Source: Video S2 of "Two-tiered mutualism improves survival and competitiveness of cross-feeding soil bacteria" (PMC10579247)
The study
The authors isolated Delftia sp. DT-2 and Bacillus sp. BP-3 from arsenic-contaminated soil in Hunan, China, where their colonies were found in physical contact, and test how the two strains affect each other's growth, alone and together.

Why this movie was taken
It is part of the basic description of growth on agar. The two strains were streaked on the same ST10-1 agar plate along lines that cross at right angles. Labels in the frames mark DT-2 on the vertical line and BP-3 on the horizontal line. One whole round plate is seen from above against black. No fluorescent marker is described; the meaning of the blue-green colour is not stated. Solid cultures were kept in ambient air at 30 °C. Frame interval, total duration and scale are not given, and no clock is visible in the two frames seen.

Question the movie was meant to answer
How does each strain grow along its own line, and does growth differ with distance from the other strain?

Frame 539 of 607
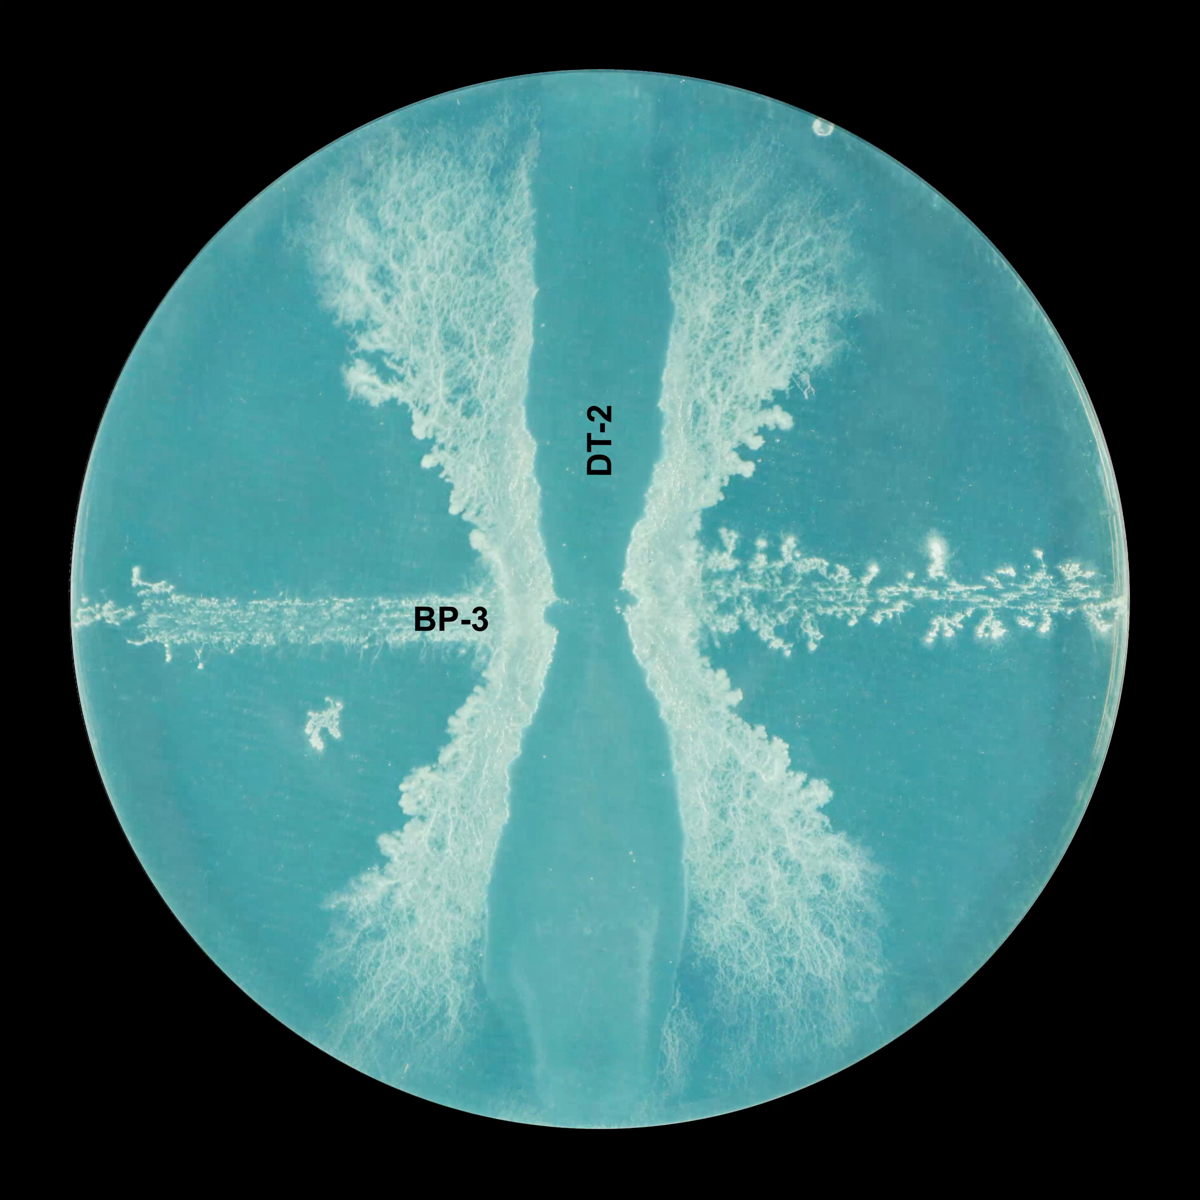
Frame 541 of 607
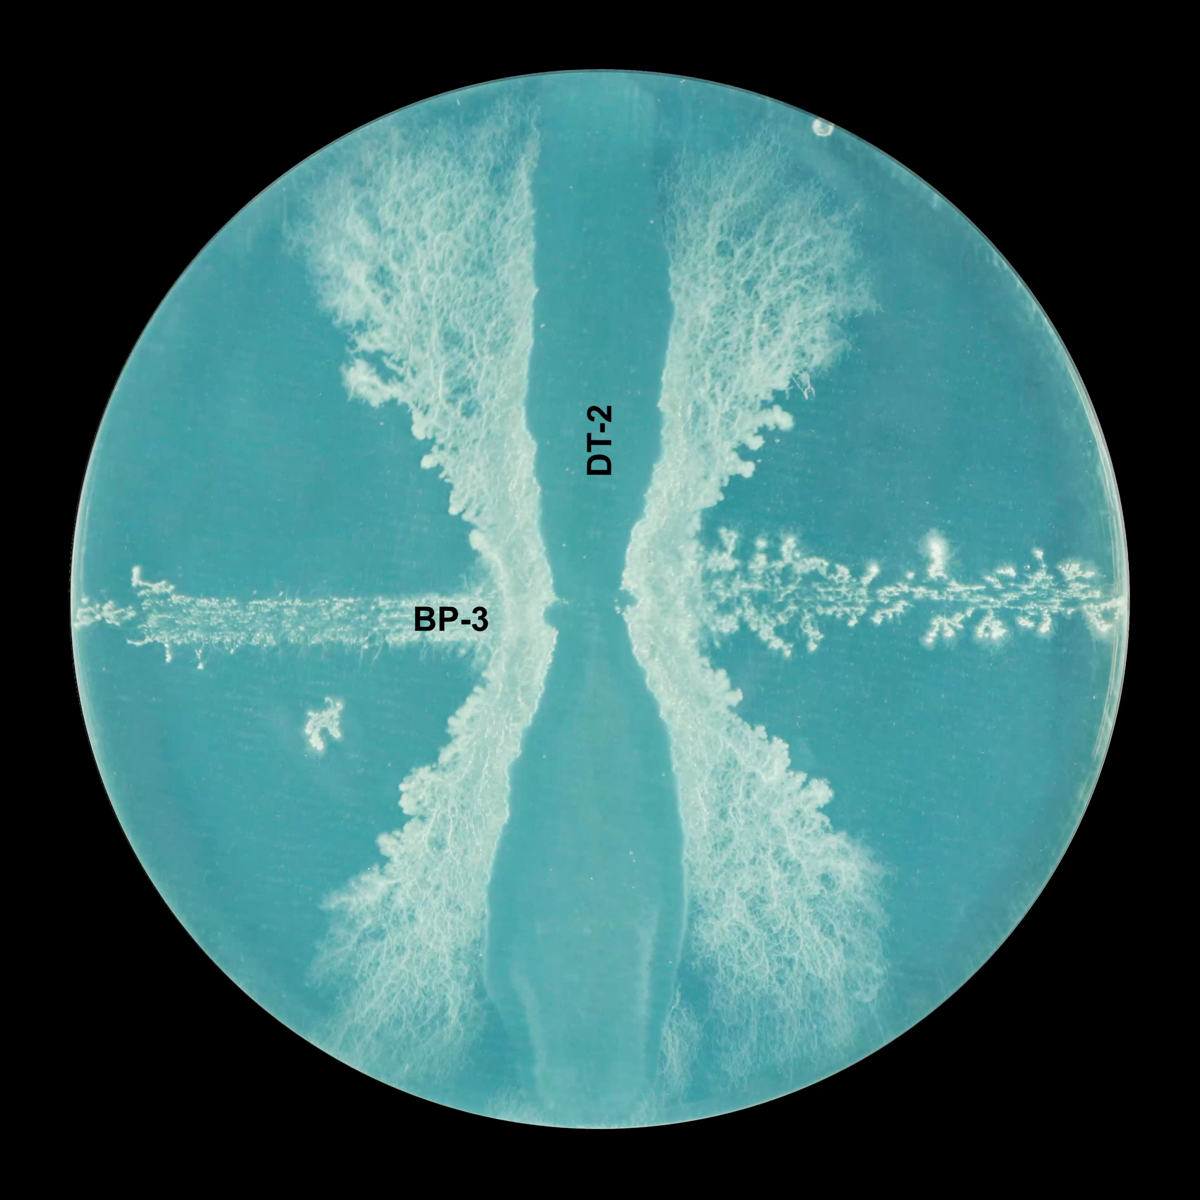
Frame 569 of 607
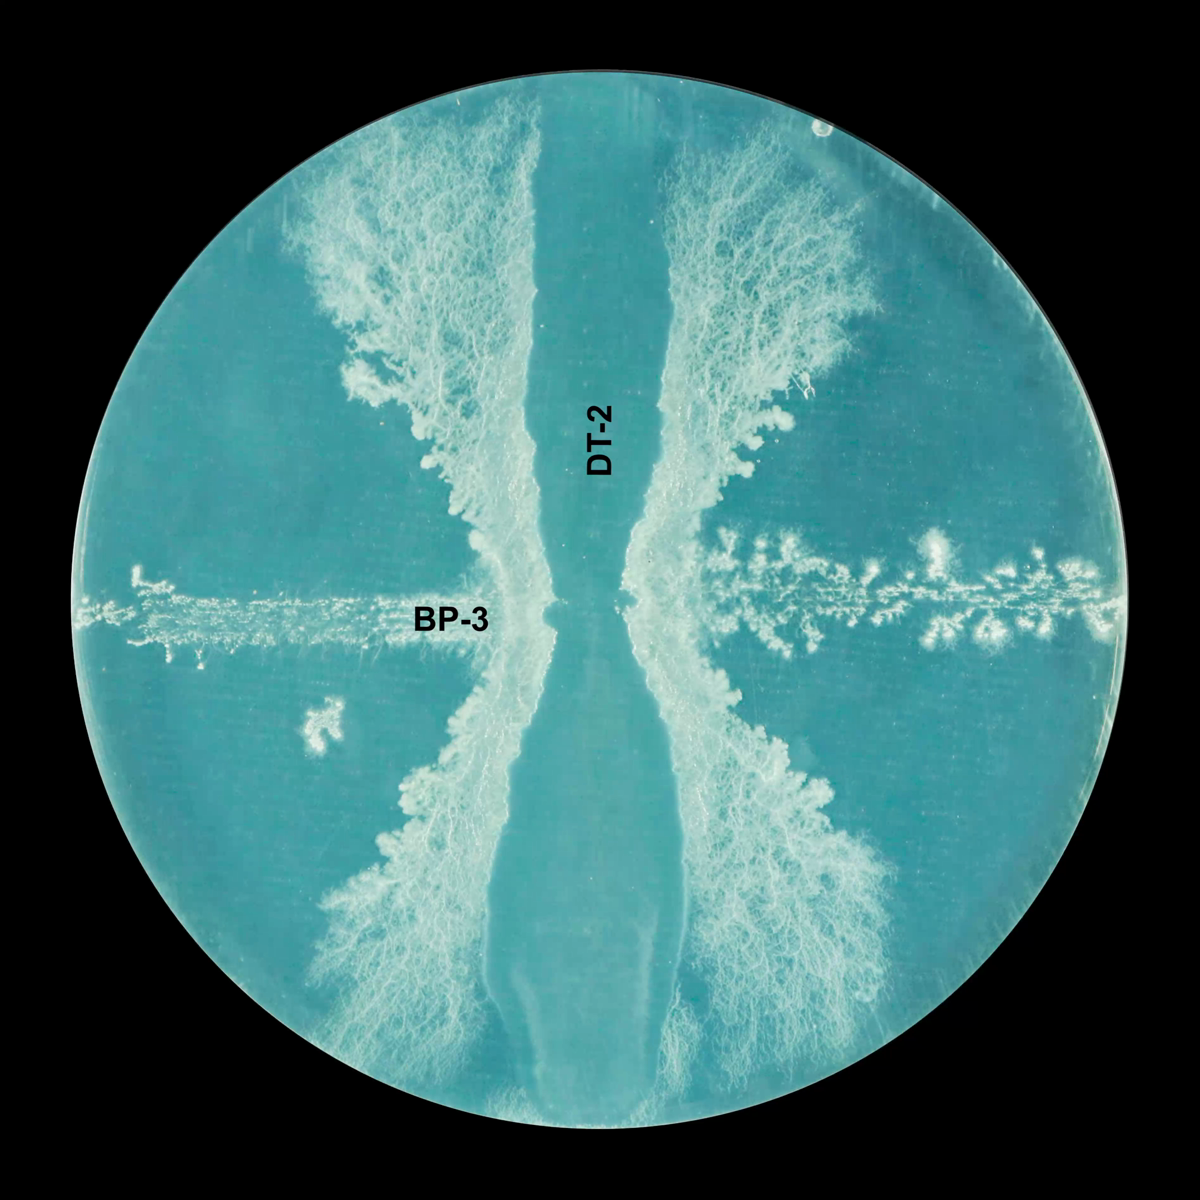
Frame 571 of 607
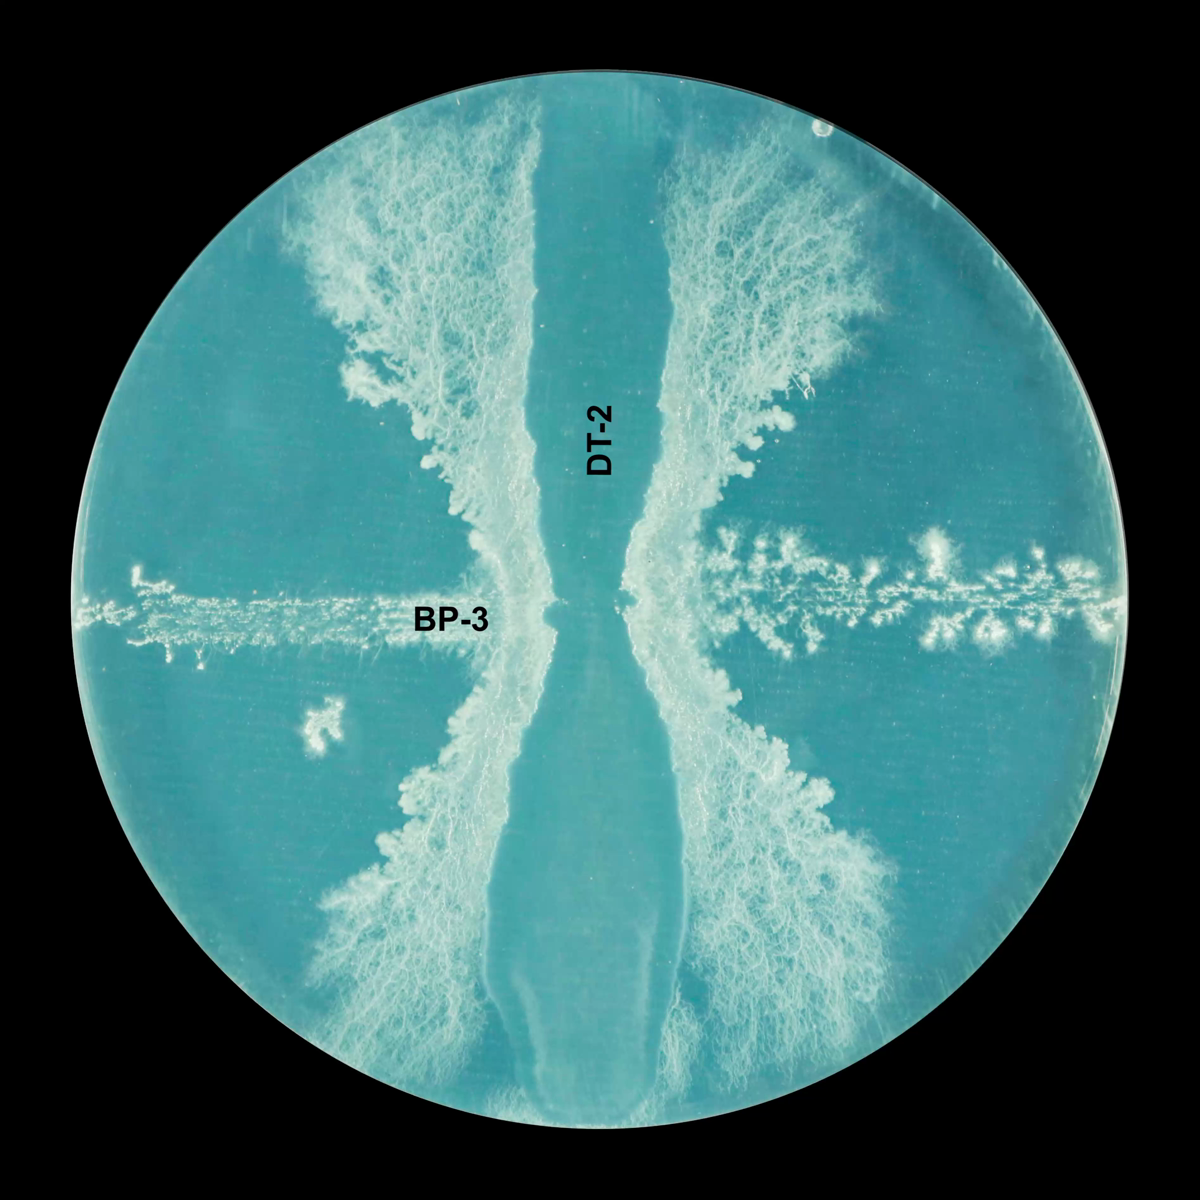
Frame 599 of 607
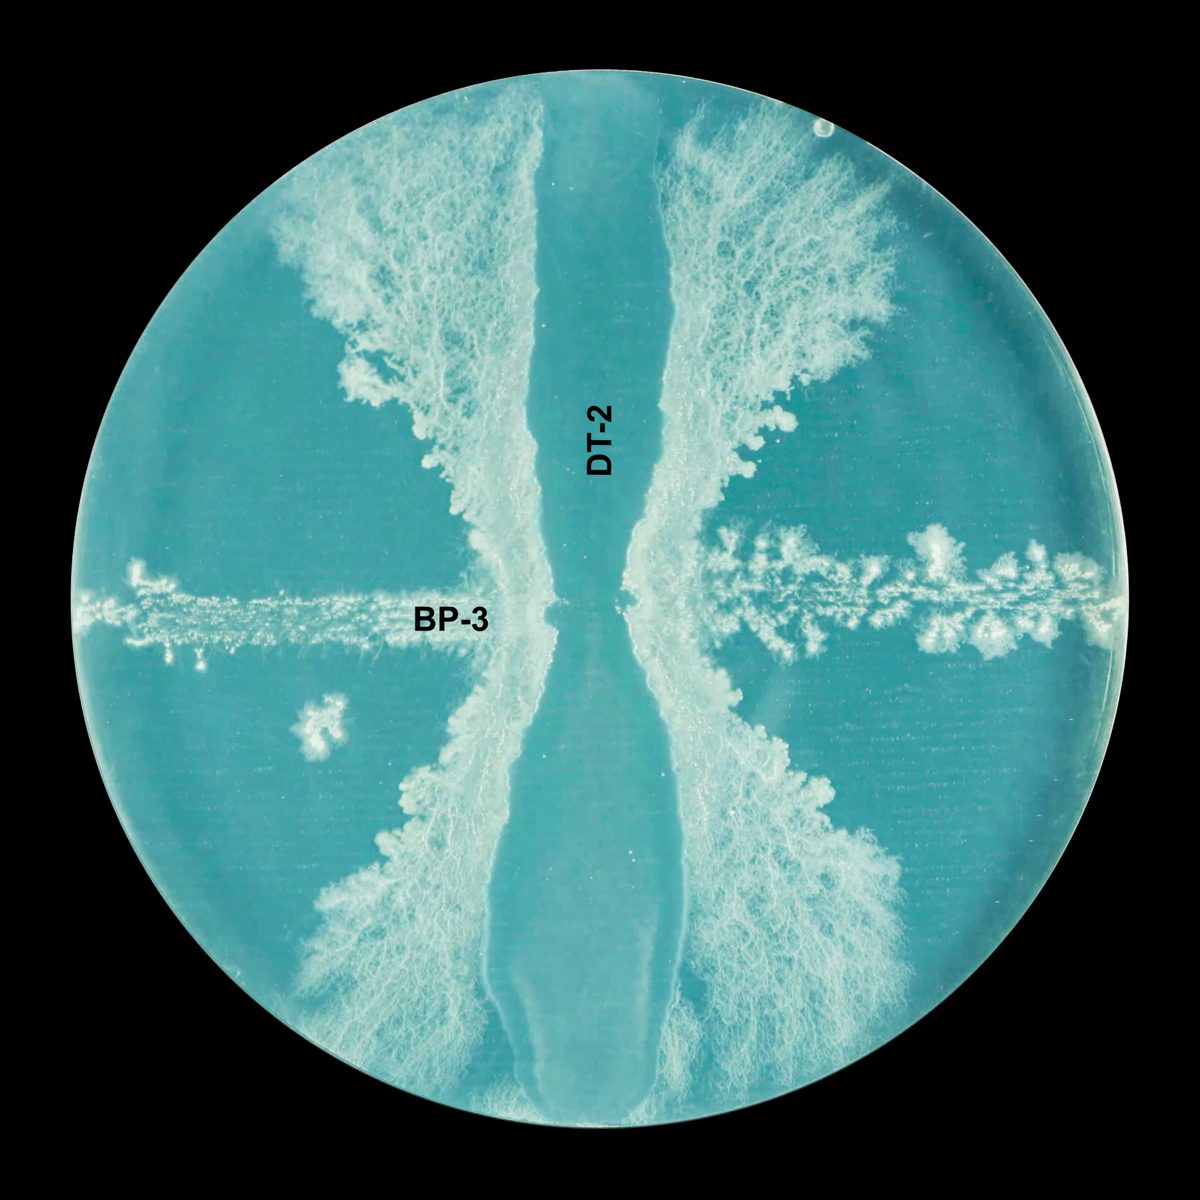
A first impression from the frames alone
Stalled BP-3 far from DT-2 resumes spreading late, from many separate tufts at about the same stage. Seen: tufts that held their outlines for hundreds of frames gain radiating fringes within the last few photographs. An outlying tuft well along the sparse arm is conspicuous early, and the isolated tuft and some tufts on the other arm follow. The response does not advance outward from DT-2 as a front. Inference: near-simultaneous restart at unconnected sites suggests a plate-wide change (moisture, pH, a DT-2 product now spread everywhere), slow adaptation, spore germination or faster-growing variants. It also means DT-2 is not strictly required for spread, or that its effect has become global.

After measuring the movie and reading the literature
Stalled bacterial tufts start spreading again late
On one plate, 14 of 14 measured patches of a soil Bacillus streak that had largely stopped growing spread again in the last four photographs, for a reason the movie cannot show.

What could not be tested comes first. There is no equally old plate of BP-3 alone, no pH image, no clock and no cell sampling, and the supplementary plate pictures could not be opened. The cause, and whether DT-2 is needed, are therefore open.

What is seen: BP-3 arms far from DT-2 stop early while BP-3 fans advance along DT-2. The movie is about 21 photographs with blended frames between. In the last ones, 14 of 14 hand-picked tufts grew, 12 of them at least twofold. Onset fell at photograph 511 in five, 541 in five, 571 in three and 601 in one. Other thresholds moved onset by at most one photograph in 13 of 14. Ten right-arm tufts had been steady (CV 4-13%); the four left-side ones were noisier, and the isolated tuft was already thickening slowly. Filaments and lobes lengthen from photo to photo, so this is growth, though the first halo at 541 may be soft focus.

The first reader's 'no front' needs correcting on one of two arms. On the left arm brightening spreads outward from the fan over three photographs. The right arm does the reverse, gaining most far from DT-2.

Evidence against my preferred cause is substantial. Across the 14 tufts, earlier onset goes with greater distance from the fan, not less. Sparse left spurs were late. Part of the left arm's middle did grow. Fan area also gained faster at 481-541, which suits a plate-wide change or longer gaps between photographs. The stall itself survives this: fans tripled between 271 and 481 while right-arm tufts stayed flat.

Video S1 is a partial repeat: foci appear in 2 of 2 counted spots between 421 and 451, but an outward fan away from DT-2 in only 1 of 2.

The paper shows that BP-3 arrests itself with pyruvic acid and that DT-2 supernatant frees it at pH 7.9 much more than at 7.0. Fig. 1A shows thin arms, without late restart. Local release from acid is my leading inference, about 40%; a plate-wide or volatile cue about 25%; variants like those in ageing B. subtilis colonies (PMC6722413) about 20%.

What is new, modestly: outward respreading of stalled Bacillus tufts at scattered sites on one co-culture plate. An old BP-3-only plate with a pH dye, and restreaked fringes, would decide.

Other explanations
1. Plate-wide or volatile cue, or general improvement of the plate, about 25%. For: 13 of 14 onsets within three photographs at unconnected sites; summed fan area also gained faster then (about 13,000-17,000 px per photograph for 361-451, about 24,000-30,000 for 481-541; sums of). Against: onset spread over four photographs, flat lower left edge, graded left arm. Drying from the rim specifically is disfavoured: the earliest tufts are farthest from the rim on average (275 px against 128 and 172).

2. Faster-growing or non-differentiating variants, about 20%. For: S1 foci look like the microcolonies of ageing B. subtilis; one S1 spot of two fans out; x=935 leads. Against: 14 of 14 tufts and a continuous stretch of the left arm seem too many for rare mutants. No restreaking.

3. Spores or survivors reviving: a cellular route compatible with 1 and with the best explanation; untestable here.

4. Focus, exposure, condensation or contamination, about 5%. Filaments advance from existing tufts; some regions stay flat.

5. Unequal photograph spacing. The faster fan gain at 481-541 could mean longer intervals, so 'sudden' is uncertain. It cannot make the whole stall: summed fan area rose about threefold between 271 and 481 (48,000 -> 146,000 px) while right-arm tufts were flat. About 5% as sole cause. The remaining 5% is unknown.

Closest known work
Nearest: PMC6722413 (opened by keyword). Same: after days, a halted B. subtilis colony yields discrete growing foci, like those in S1. Differs: single strain, foci on the colony, mutations shown. Left as new: outward respreading of stalled tufts on a co-culture plate.

PMC10579247 (source, opened): BP-3 acid arrest and rescue by DT-2 or its supernatant. Differs: no late revival of the abandoned arms in what was read.

PMC5207766 (opened by keyword): Streptomyces exploration, repressed by glucose and acid, linked to rising pH and passed to separated colonies by trimethylamine. Same: delayed spreading at a distance. Differs: organism; colonies not arrested first.

PMC11420290 (opened by keyword): fungus raises agar pH by diffusible compounds and S. griseus grows. Differs: about 5 mm range, no many-site restart.

Other search hits were seen as openings only.

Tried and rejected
Two-photo unblending: residual up to 0.4, only partly valid; post-jump frames used instead. Distance from the fan as predictor: rejected, the trend over 14 tufts runs the other way. Rim origin: rejected. Focus alone: rejected. My earlier statements that the middle of the left arm stays flat and that fans show no step were too strong: its upper edge grew and fan gain rose at 481-541. Supplement pictures could not be opened. Not run: random tuft sampling, foci count in the third S1 spot, threshold scan of the left front.

